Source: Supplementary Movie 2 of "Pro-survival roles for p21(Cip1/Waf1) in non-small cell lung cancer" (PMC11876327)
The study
The authors film single lung cancer cells carrying fluorescent reporters to ask how p21 affects whether cells keep dividing or pause in quiescence (a reversible arrest), in normal growth and with chemotherapy.

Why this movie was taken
It shows the A549 (TP53 wild-type) reporter line. Left panel: mRuby-PCNA, PCNA tagged at its own gene; its nuclear pattern and level change through the cell cycle and are used to define the phases. Right panel: same cells, CDK2L-GFP, a CDK2 activity sensor read from its location (generally more nuclear when activity is low, more cytoplasmic when high). Both panels are greyscale. Widefield or confocal mode is not stated; 20x objective, one image every 10 min. The printed clock runs 00:00 to 21:00, read as hours:minutes, which fits 127 frames. No scale bar. No treatment is given for this movie; it is probably untreated or control, but this is unsure.

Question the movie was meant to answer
How do PCNA pattern and CDK2 sensor location change over time in individual cells, and do cells differ from one another?

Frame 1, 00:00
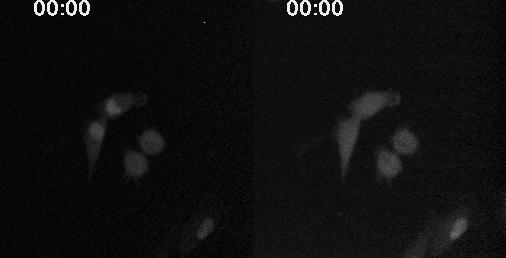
These A549 lung cancer cells each face a choice between another division and a reversible pause, and CDK2 activity is central to it. CDK2 with its cyclins drives cells into and through DNA replication. The p53 target p21 inhibits CDK2, so daughter cells that carry enough p21 can stall with low activity. PCNA, the clamp that tethers DNA polymerase, gathers at replication sites in S phase. CDK2 phosphorylation drives the sensor out of the nucleus. Filming both in the same cells should show when each one replicates, divides or waits; p21 itself is not visible here.

The five clear cells already differ. In the two elongated, touching cells, PCNA is concentrated in a compact nucleus but also fills the cytoplasm, and the sensor spreads through both with little contrast. That could mean raised CDK2 activity, or nuclei rebuilt so recently after division that import is unfinished. The lone cell apart from the group holds the sensor mainly in its nucleus, as expected for low activity in early G1 or quiescence, which one frame cannot separate. In the adjacent rounded pair, both proteins fill the cell with no distinct nucleus, so the nuclear envelope is probably open or only now reforming. They are probably newborn sisters, though two neighbours in mitosis would look similar. No replication foci are resolved.

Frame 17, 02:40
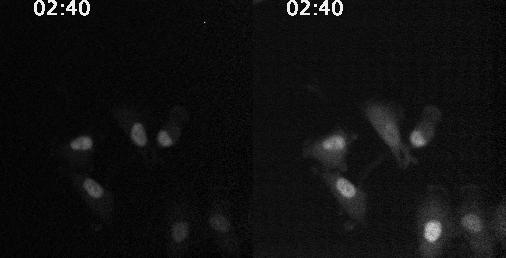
The rounded pair completes division and re-enters G1. Half an hour in, the two cells have spread apart but still share a thin bridge, which confirms they are sisters. PCNA gathers into their re-forming nuclei first; the sensor is still nearly even at 00:50 and becomes clearly nuclear only by 01:20 to 01:50, as expected when nuclear import resumes and CDK activity is low after mitosis.

The elongated, touching pair becomes sensor-nuclear sooner, within the first 30 to 50 minutes, so they look like slightly older newborn sisters finishing import.

That pair now diverges. In the upper cell, the first exporter, the sensor falls from nearly three times the cytoplasmic level at 01:30 to about 1.6 times by 02:40, while PCNA stays nuclear, so the envelope is intact and CDK2 activity is probably rising. Its likely sister drops only slightly and keeps the sensor clearly nuclear. Unequal p21 could explain this, but is not visible.

The rounded pair's daughters crawl apart: one ends beside the first exporter and the other near the first exporter's sister, still joined by a faint strand at 02:40. A second dim-PCNA cell, strongly sensor-nuclear, enters near the lone cell from about 01:30. No replication foci are resolved, so S phase is not shown.

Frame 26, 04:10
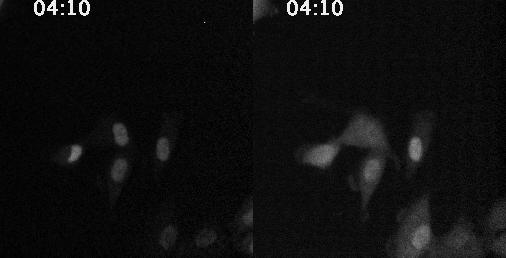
CDK2 activity is probably starting to rise in more of these cells, at different times in each. In the first exporter, the sensor drifts on toward an even spread while PCNA remains nuclear, so the change has held for at least 90 minutes. Its new neighbour, one of the formerly rounded sisters, holds the sensor firmly in the nucleus at nearly four times the cytoplasmic level, so its activity stays low.

The other rounded sister touches the first exporter's probable sister, and this unrelated pair stretches apart and separates by 03:40. The first exporter's sister loses much of its nuclear sensor contrast by 04:10, and its former partner loses some by 04:00. The former also contracts around a bent, compact nucleus, so thicker cytoplasm over the nucleus could mimic part of that export. The two dim-PCNA cells near the field edge also become less sensor-nuclear, the original lone cell gradually and the newcomer from about 03:20. That hints that they are leaving a low-CDK2 state rather than settling into quiescence.

PCNA shows no replication foci, so these cells are most simply in G1. Their ruffling edges and changing contacts show active crawling.

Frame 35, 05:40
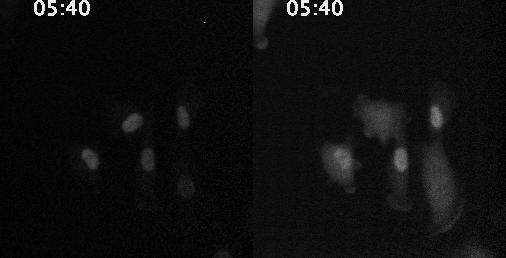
CDK2 activity now diverges further among the cells. The dim-PCNA newcomer, the lone cell from here on because the original one leaves the field, keeps losing nuclear sensor, from about 1.8 times the cytoplasmic level at 04:10 to nearly even by 05:40, while PCNA remains nuclear. CDK2 activity is therefore probably rising with the envelope intact. Counted from 03:20 the fall takes more than two hours, a gradual rise rather than a fast switch, though shape change during its crawl may add to it.

The first exporter stays close to even, consistent with a sustained commitment toward S phase. Of the formerly rounded sisters, the one that crawled away remains strongly sensor-nuclear, and the other becomes strongly nuclear again as its cytoplasm thins. Its dip was therefore probably at least partly cell thickness, and both are probably still low-CDK2. As the contracted cell, the first exporter's probable sister, relaxes, its nucleus also stands out again in the sensor by 05:40, modestly.

The first exporter drops its contact with the contracted cell around 05:10, and its nucleus deforms briefly as it crawls. No PCNA foci are resolved, so S phase remains unshown.

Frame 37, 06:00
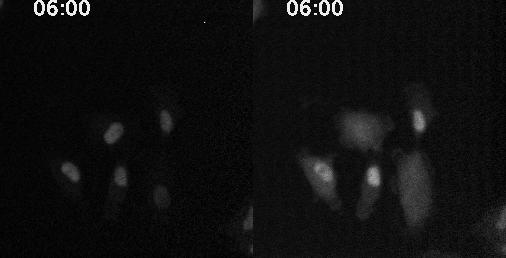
The cells keep their separate CDK2 states over these 20 minutes, even as their shapes change. The first exporter draws in its ragged edges, and the lone cell retracts its curved trailing rim and becomes shorter. In both, the sensor stays nearly even while PCNA remains nuclear, which favours sustained intermediate CDK2 activity over a brief shape effect. Both daughters of the rounded pair stay strongly sensor-nuclear, so their activity is probably still low.

The formerly contracted cell, the first exporter's probable sister, stretches into a tapered shape, and its nucleus stands out more clearly in the sensor, with a darker patch inside that is probably a nucleolus. Its cytoplasm remains fairly bright, so its state looks intermediate. This supports thickness as part of its earlier apparent export.

All the nuclei shift together, which is field movement, not coordinated migration. PCNA still shows no resolved replication foci, so even the high-sensor-export cells cannot be placed in S phase.

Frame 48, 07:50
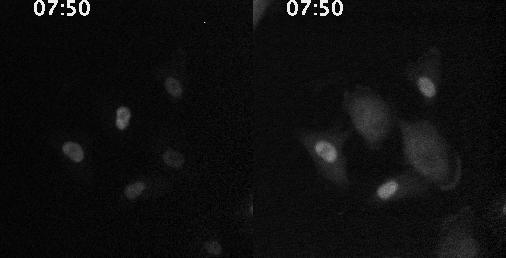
The first exporter is probably moving toward, or into, S phase. From 06:20 its nucleus is slightly darker than the cytoplasm in the sensor, so export has gone beyond even. By 06:40 its PCNA looks mottled around darker, nucleolus-like patches, and from about 07:20 it stands out above its neighbours'. Sustained CDK2 activity with PCNA build-up, an E2F-driven step in other cells, would explain both, but discrete replication foci are still not resolved. The lone cell crosses the sensor's midpoint at almost the same time, also becoming slightly sensor-depleted, yet its PCNA stays dim, so CDK2 activity and PCNA level are not tightly matched here.

The two strongly sensor-nuclear sisters stay that way while their PCNA dims. Quiescent cells are known to lose PCNA [PMC5464964], and although nuclear flattening could contribute, the summed nuclear PCNA also falls. The tapered cell now also looks low-CDK2: its cytoplasm fades while its nucleus stays bright, which weakens my "intermediate" reading.

A neighbour at the field edge briefly shows bright, patchy nuclear PCNA from 06:40 to 07:30, consistent with S or G2.

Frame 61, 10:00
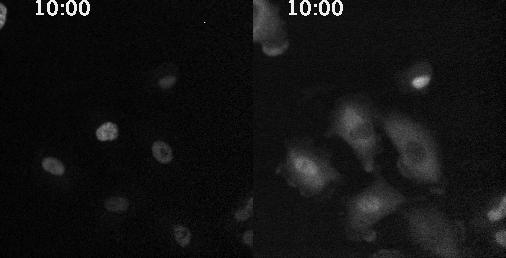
CDK2 activity is probably climbing in four of the five cells, leaving one low. In the first exporter, the nucleus is clearly darker than the cytoplasm in the sensor by 09:00 and stays so, while bright PCNA becomes coarser and more speckled by 09:40 to 10:00. That fits early S phase better than before, although single replication foci remain uncertain. The lone cell follows in PCNA: it strengthens from about 08:30 around a dark, probably nucleolar centre, while its slight sensor depletion deepens to a plainly dark nucleus by 09:00. Its earlier mismatch was therefore probably a lag, with PCNA build-up trailing CDK2 activation.

Two of the three sensor-nuclear cells lose contrast gradually from 08:00 to 08:30, and their cytoplasm brightens until their nuclei stand out only modestly. They are the first exporter's probable sister and one of the rounded pair's daughters. Both are probably leaving the low-CDK2 state, which weakens my quiescence suggestion for the dim-PCNA daughter; blebbing and thicker cytoplasm could exaggerate the shift. Its own sister keeps bright nuclear sensor and dim PCNA as it contracts by 10:00, consistent with prolonged G1 or quiescence.

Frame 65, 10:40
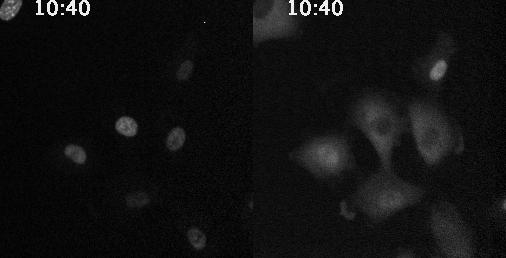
The cells hold the CDK2 states they had reached, with two now well past the sensor's midpoint and one still low. In the first exporter and the lone cell, nuclei stay darker than cytoplasm in the sensor throughout, so CDK2 activity is probably sustained. The first exporter's PCNA remains bright and mottled, still compatible with early S phase but without clearly separate foci. A neighbour at the field edge, brought further into view by a field shift, combines speckled bright PCNA with a sensor-depleted nucleus, a stronger S-phase candidate.

The dim-PCNA cell keeps only a weak nuclear sensor excess and its PCNA has not risen, so any CDK2 increase there still precedes PCNA build-up. The other intermediate cell rounds up, making its ratio harder to judge. The low-CDK2 cell re-extends and its nucleus loses some sensor brightness but remains strongly nuclear, so its peak at 10:00 partly reflected compaction.

Thin curved ruffles come and go, and the first exporter's tail meets the dim-PCNA cell, showing that cells with differing CDK2 states all keep moving.

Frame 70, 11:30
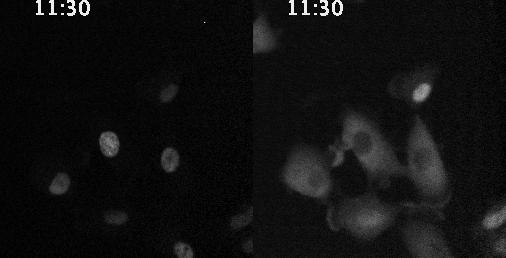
The cell that had rounded up now appears to be passing the sensor's midpoint, so its CDK2 activity is probably still climbing. Its nuclear sensor excess fades by 11:10, and by 11:30 the nucleus is slightly darker than the cytoplasm, with PCNA intact and moderately bright. The cell has spread again, which makes thick cytoplasm a less likely cause.

The first exporter and lone cell keep their sensor-depleted nuclei, consistent with sustained activity. The first exporter's bright PCNA looks granular, though sharper focus at 11:30 helps. The upper edge neighbour shows bright PCNA spots until about 11:00, before leaving view, the best evidence so far for replication foci.

The dim-PCNA cell's sensor is almost even at 10:50 to 11:20, but its centre brightens again as it compacts, so commitment is uncertain. The low-CDK2 cell stays strongly sensor-nuclear with dim PCNA, and a similar sensor-nuclear cell sits at the field edge, so low CDK2 is not unique to one cell.

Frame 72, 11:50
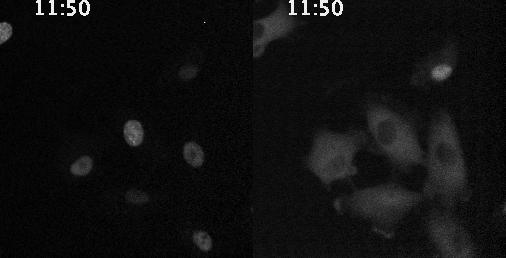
The dim-PCNA cell most simply sits near the sensor's midpoint. The central sensor brightness it showed at 11:30 weakens by 11:40 and is almost even with the cytoplasm by 11:50 as the cell lengthens, so compaction probably caused the earlier brightening. Its PCNA is still very faint, leaving commitment unproven.

The formerly rounded cell keeps a slightly sensor-depleted nucleus while it flattens and becomes angular, which supports a real, modest rise in CDK2 activity. The first exporter and lone cell remain sensor-depleted. A few brighter PCNA points in the first exporter's nucleus at 11:50 could be replication foci, though one frame cannot establish them.

The low-CDK2 cell stays strongly sensor-nuclear with faint PCNA. Its nuclear sensor signal drops, but the whole field dims too, so this is not evidence of export. A field shift brings back the upper edge neighbour, whose bright PCNA and sensor-depleted nucleus still fit S phase or G2. Ruffles change within ten minutes, while CDK2 states hold.

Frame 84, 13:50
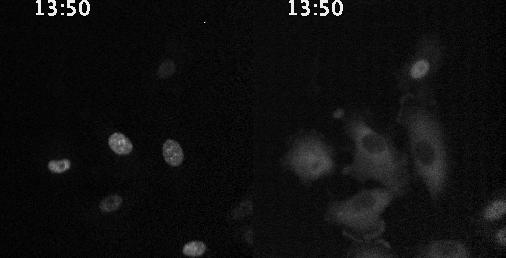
The dim-PCNA cell now probably commits toward S phase, so four of the five followed cells have crossed the sensor's midpoint. Its sensor is nearly even through 13:10, then by 13:50 the nucleus is darker than the cytoplasm. Its PCNA also strengthens from about 13:30 around a dark, probably nucleolar centre. Its sensor began to leave the nucleus hours earlier, so CDK2 activation again seems to precede visible PCNA build-up, as in the lone cell, and the earlier quiescence suggestion no longer fits.

The first exporter keeps bright PCNA spots across several frames, and the lone cell's PCNA turns finely speckled by 13:50. With both nuclei steadily sensor-depleted, S phase is now the likeliest reading, although single foci are barely resolved. The formerly rounded cell shows a clearly sensor-depleted nucleus at 12:30 to 12:50 and brightening PCNA, then contracts and blurs its ratio.

The low-CDK2 cell stays sensor-nuclear with faint PCNA, nearly 14 hours into the movie, while the dim-PCNA cell that has just advanced is its sister. That increasingly suggests quiescence, possibly held by p21, but a very long G1 remains possible.

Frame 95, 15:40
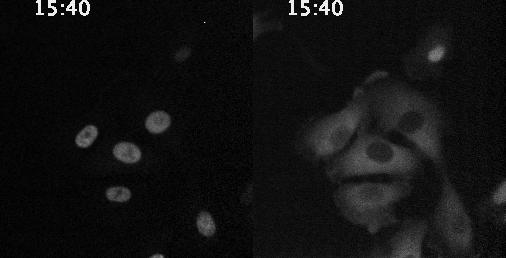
Two cells have probably finished replicating their DNA and entered G2. The first exporter and the lone cell begin with speckled PCNA. In the lone cell, now the one nearer the low-CDK2 cell, the speckles fade into an even nuclear signal by about 14:30 to 14:40. The first exporter shows its most distinct PCNA spots at 14:40 to 14:50, then becomes much smoother by 15:20. Both stay PCNA-bright and clearly sensor-depleted, as expected when the clamp leaves replication sites while CDK activity remains high. In other cells PCNA is most granular at the end of S phase [PMC5464964], which fits this sequence. Defocus is less likely, because neighbouring nuclei keep crisp nucleolar gaps. The speckles now read more firmly as replication foci than in my earlier notes. The lone cell began its PCNA build-up later yet finishes first, so its S phase was probably shorter.

The dim-PCNA cell's PCNA keeps strengthening and its nucleus stays modestly darker than the cytoplasm in the sensor, supporting progress toward S phase. The formerly rounded cell spreads after 15:00, and its bent nucleus becomes oval and sensor-depleted by 15:40, so contraction had probably masked its CDK2 activity. The low-CDK2 cell remains sensor-nuclear with faint PCNA.

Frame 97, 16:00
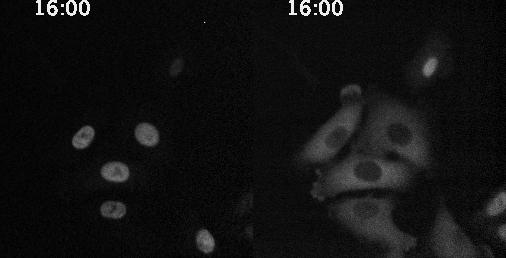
All four advancing cells hold CDK2 activity probably above the sensor's midpoint. The formerly rounded cell pulls into a smooth spindle with a round knob at its tip, and its nucleus becomes plainly darker than the cytoplasm in the sensor (about 0.7 to 0.6 of its level), firming up the modest depletion at 15:40. The dim-PCNA cell keeps the sensor-depleted nucleus it has had since about 13:40 as it flattens and sends out a long process. Depletion that persists through this shape change is more likely sustained export than a thickness effect. Both nuclei keep nucleolar gaps in PCNA but no definite foci. Their summed PCNA has nevertheless risen nearly twofold since noon on the clock in the spindle cell and nearly threefold in the dim-PCNA cell, so S phase entry is likely though unproven.

The two probable G2 cells hold bright, mostly even PCNA and strong sensor depletion, with intact oval nuclei, so neither has begun mitosis.

The low-CDK2 cell stays sensor-nuclear with faint PCNA, as do neighbours at the field edge, which suggests that this paired state recurs in the population.

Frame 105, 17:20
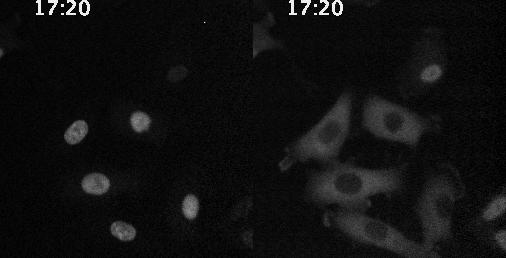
The lone cell, the probable G2 cell nearer the low-CDK2 cell, may be preparing for mitosis. It stays spread until 17:10. By 17:20 it has drawn in its margins and pulled away from its neighbours, and its smooth, PCNA-bright nucleus is suddenly smaller and rounder. The nucleus still excludes the sensor, so the envelope is intact and division has not begun. Adhesion loss before mitotic rounding would fit, but so would ordinary contraction making the nucleus less flat. The first exporter keeps even PCNA and strong sensor depletion without contracting.

A further cell that crawls in from the field edge, speckled in PCNA around 10:00 to 11:00, now carries bright, smooth PCNA in a sensor-depleted nucleus, so it is probably in G2 as well.

The spindle cell and the once dim-PCNA cell hold sensor-depleted nuclei as they reshape, so their CDK2 activity is probably sustained. In both, PCNA becomes more mottled and the nucleolar gaps less obvious, as early S phase might look, though foci are not resolved.

The low-CDK2 cell's nucleus broadens and its sensor dims, probably from flattening, since the signal stays strongly nuclear and PCNA remains faint.

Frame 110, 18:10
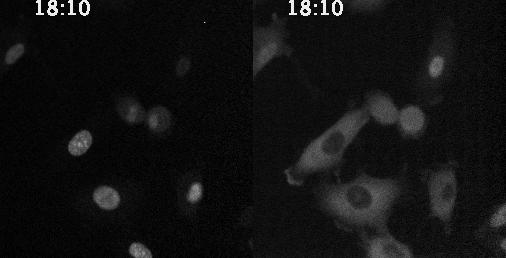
The probable G2 cell nearer the low-CDK2 cell divides, confirming that its contraction at 17:20 was the start of mitotic rounding. Between 17:20 and 17:30 its envelope opens: PCNA and sensor both flood the whole cell. It is spherical at 17:40 and already two separate bodies by 17:50, so anaphase and most of furrowing fit within about ten minutes. Counting from the loss of PCNA speckles near 14:35, its G2 lasted roughly three hours.

By 18:00 PCNA gathers in each daughter on the side facing its sister, consistent with nuclei re-forming and importing it. The sensor remains nearly even at 18:10, the same lag as in the first pair, so this cannot yet reveal whether the daughters will pause or continue.

The elongated cell touching the daughters shows brighter PCNA points from 17:40 in a sensor-depleted nucleus, so it is probably replicating. The broad cell with even PCNA keeps an intact nucleus and has not entered mitosis. The low-CDK2 cell stays sensor-nuclear.

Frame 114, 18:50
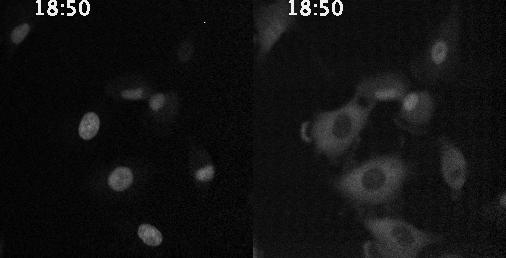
The newborn daughters re-enter G1 and rebuild their nuclei, with the sensor following PCNA in. PCNA tightens into a bar-shaped nucleus in one and a small oval in the other by 18:40, both still near the sister-facing side, while the cytoplasm flattens. The sensor begins to collect there at 18:30 and is plainly nuclear in both by 18:50, roughly an hour after they separated. Resumed import with low CDK activity explains this, and the sisters match so far, so neither has yet shown whether it will pause or continue.

The elongated cell keeps scattered PCNA points through 18:40 in a sensor-depleted nucleus, supporting ongoing replication; they are less distinct at 18:50. The broad cell draws in its edges and its nucleus rounds slightly, but PCNA and sensor stay separated by an intact envelope. Dated from smooth PCNA at 15:20, its probable G2 now exceeds its neighbour's three hours.

The low-CDK2 cell's nuclear sensor dims without clear cytoplasmic gain, so export is unproven.

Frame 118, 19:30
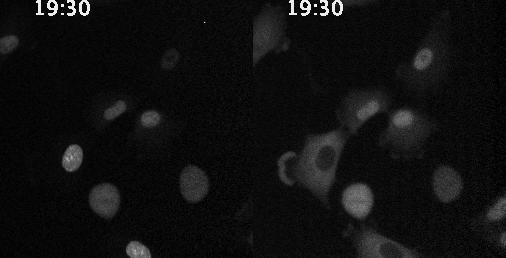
Two more cells enter mitosis, almost together. The broad cell with even PCNA, the first exporter, keeps a sensor-excluding nucleus through 19:10. By 19:20 its envelope has opened, mixing PCNA and sensor through a pear-shaped body that becomes nearly spherical by 19:30. Counted from smooth PCNA at 15:20, its probable G2 lasted about four hours, against roughly three in the lone cell. The probable G2 cell that crawled in from the field edge also loses its bright PCNA nucleus and small sensor-dark zone between 19:10 and 19:20. Its nucleus had already been compacting since about 17:30, well before the envelope opened, as the cell contracted. Neither has visibly separated chromosomes or a furrow. With no nuclear barrier, sensor location no longer reports CDK2 activity in either cell.

The newborn sisters stay sensor-nuclear as their nuclei lengthen and cytoplasm thins, so both remain low-CDK2 without diverging. The elongated cell beside them again shows sharp PCNA points in a sensor-depleted nucleus, so the fading at 18:50 was not the end of replication. The low-CDK2 cell holds its state, avoiding division while others divide around it.

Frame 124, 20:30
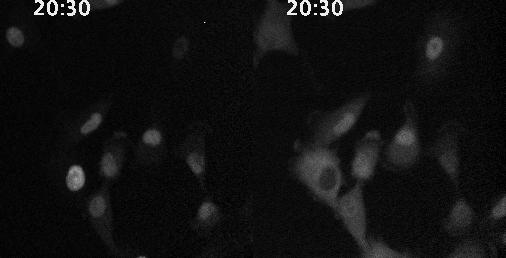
Both mitotic cells divide, each producing two daughters that now re-enter G1. The one farther from the replicating elongated cell splits first, forming two touching bodies by 19:40; its spherical neighbour is only lumpy then and becomes two cells by 19:50. From envelope opening near 19:20, mitosis therefore took roughly 20 and 30 minutes.

PCNA gathers toward the sister-facing sides in both pairs by about 20:00 and marks compact nuclei in all four daughters by 20:30, as the cells elongate and spread. The sensor again lags: one daughter beside the elongated cell shows a weak nuclear excess, while the others remain nearly even. Since nuclear import is still recovering, this cannot yet reveal differing CDK2 activity.

The elongated cell keeps PCNA points until about 20:20, then looks bright and smoother at 20:30, perhaps approaching G2, though one frame is insufficient. The once dim-PCNA cell, now partly out of the field, shows bright, granular PCNA at 19:50 to 20:20 in a sensor-depleted nucleus, so it is probably replicating too. The earlier sisters stay sensor-nuclear; reduced contrast in one accompanies its contraction. The low-CDK2 cell, the sister of that replicating cell, still persists with faint PCNA.

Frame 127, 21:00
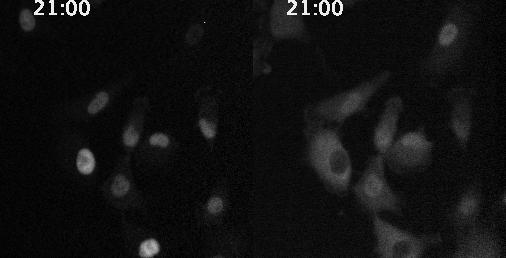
The newborn daughters continue into G1 as nuclear import catches up. Beside the bright-PCNA elongated cell, both sisters become sensor-nuclear; the lower one changes from nearly even to a distinct nuclear excess by 21:00. In the other pair, one daughter gains a modest excess while its sister stays nearly even, a difference that could still be import lag or thickness.

The elongated cell keeps bright, mostly smooth PCNA and a sensor-depleted nucleus, so it has probably reached G2, though a faint nucleolar gap and dimmer focus leave late S possible. One earlier sister rounds up and bends its nucleus while its sensor contrast falls; its sibling's contrast also weakens, so CDK2 reactivation is unproven.

The low-CDK2 cell ends still sensor-nuclear with faint PCNA, best explained by quiescence. Over 21 hours, cells in one culture replicated, divided or waited. Differing p21 could underlie this, but the movie does not measure it.

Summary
Cyclin-bound CDK2 drives cells into DNA replication, and p21 can restrain it. After division, nuclei rebuild and CDK2 activity is low; the earliest cells were sensor-nuclear by about 01:50. Cells then left this state gradually and at different times: export began near 01:30 in the first exporter and 03:20 in the lone cell, both passing the sensor's midpoint near 06:20, and began near 08:00 in two others, which passed it near 11:10 and 13:00. PCNA rose later, from about 07:20, 08:30, 12:30 and 13:00 in these four. In the first two, speckled PCNA, probably replication foci, smoothed out between about 14:30 and 15:20, as expected on entering G2, first in the lone cell. The lone cell divided between 17:20 and 17:50, and the first exporter between 19:20 and 19:50, alongside a neighbour. The daughters regained nuclear PCNA first and nuclear sensor later. One cell stayed sensor-nuclear with fading PCNA to 21:00, probably quiescent. All the cells kept crawling and reshaping, sometimes distorting the sensor's apparent location.

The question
The movie answers it partly. It clearly shows both reporters changing within individual cells and cells differing: by 07:50 some nuclei strongly hold the sensor while others are near or just past even, and by 11:50 several exclude it while one remains strongly sensor-nuclear. Frames from 14:30 to 15:20 support the S-to-G2 change, 17:20 to 19:50 show mitosis, and 18:10 to 21:00 show G1 re-entry. Precise S-phase start is unclear because foci are barely resolved. Cell thickness, rounding and field brightness affect the sensor, most obviously in the temporary loss of nuclear contrast around 04:00. Quiescence is inferred, and p21 is not measured, so the cause of the differences remains open.

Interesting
1. Sensor export began roughly four to six hours before nuclear PCNA rose in all four advancing cells, but PCNA rose within about two hours of the sensor's midpoint. This may reflect time for E2F-driven expression once CDK2 activity is high enough. I am moderately sure of the order, less of the intervals. An E2F reporter and EdU labelling would test it.

2. Sisters diverged in both early pairs. The first exporter passed the sensor's midpoint about five hours before its probable sister. Of the rounded pair's daughters, one advanced after 13:00 and the other was still low at 21:00. Unequal p21, perhaps from inherited DNA damage, could explain this: in RPE1 cells sister p21 levels usually match, but 29% of divisions left a damage focus in only one sister [PMC5364389]. I am fairly sure of the divergence, unsure of the cause. Tagged p21, 53BP1 imaging and p21 knockout would test it.

3. After division, nuclear sensor lagged PCNA by tens of minutes in several sister pairs. Slower import or lingering phosphorylation could cause this, making early ratios unreliable. I am confident of the lag. Comparing an unphosphorylatable sensor, or adding a CDK inhibitor at anaphase, would separate these causes.

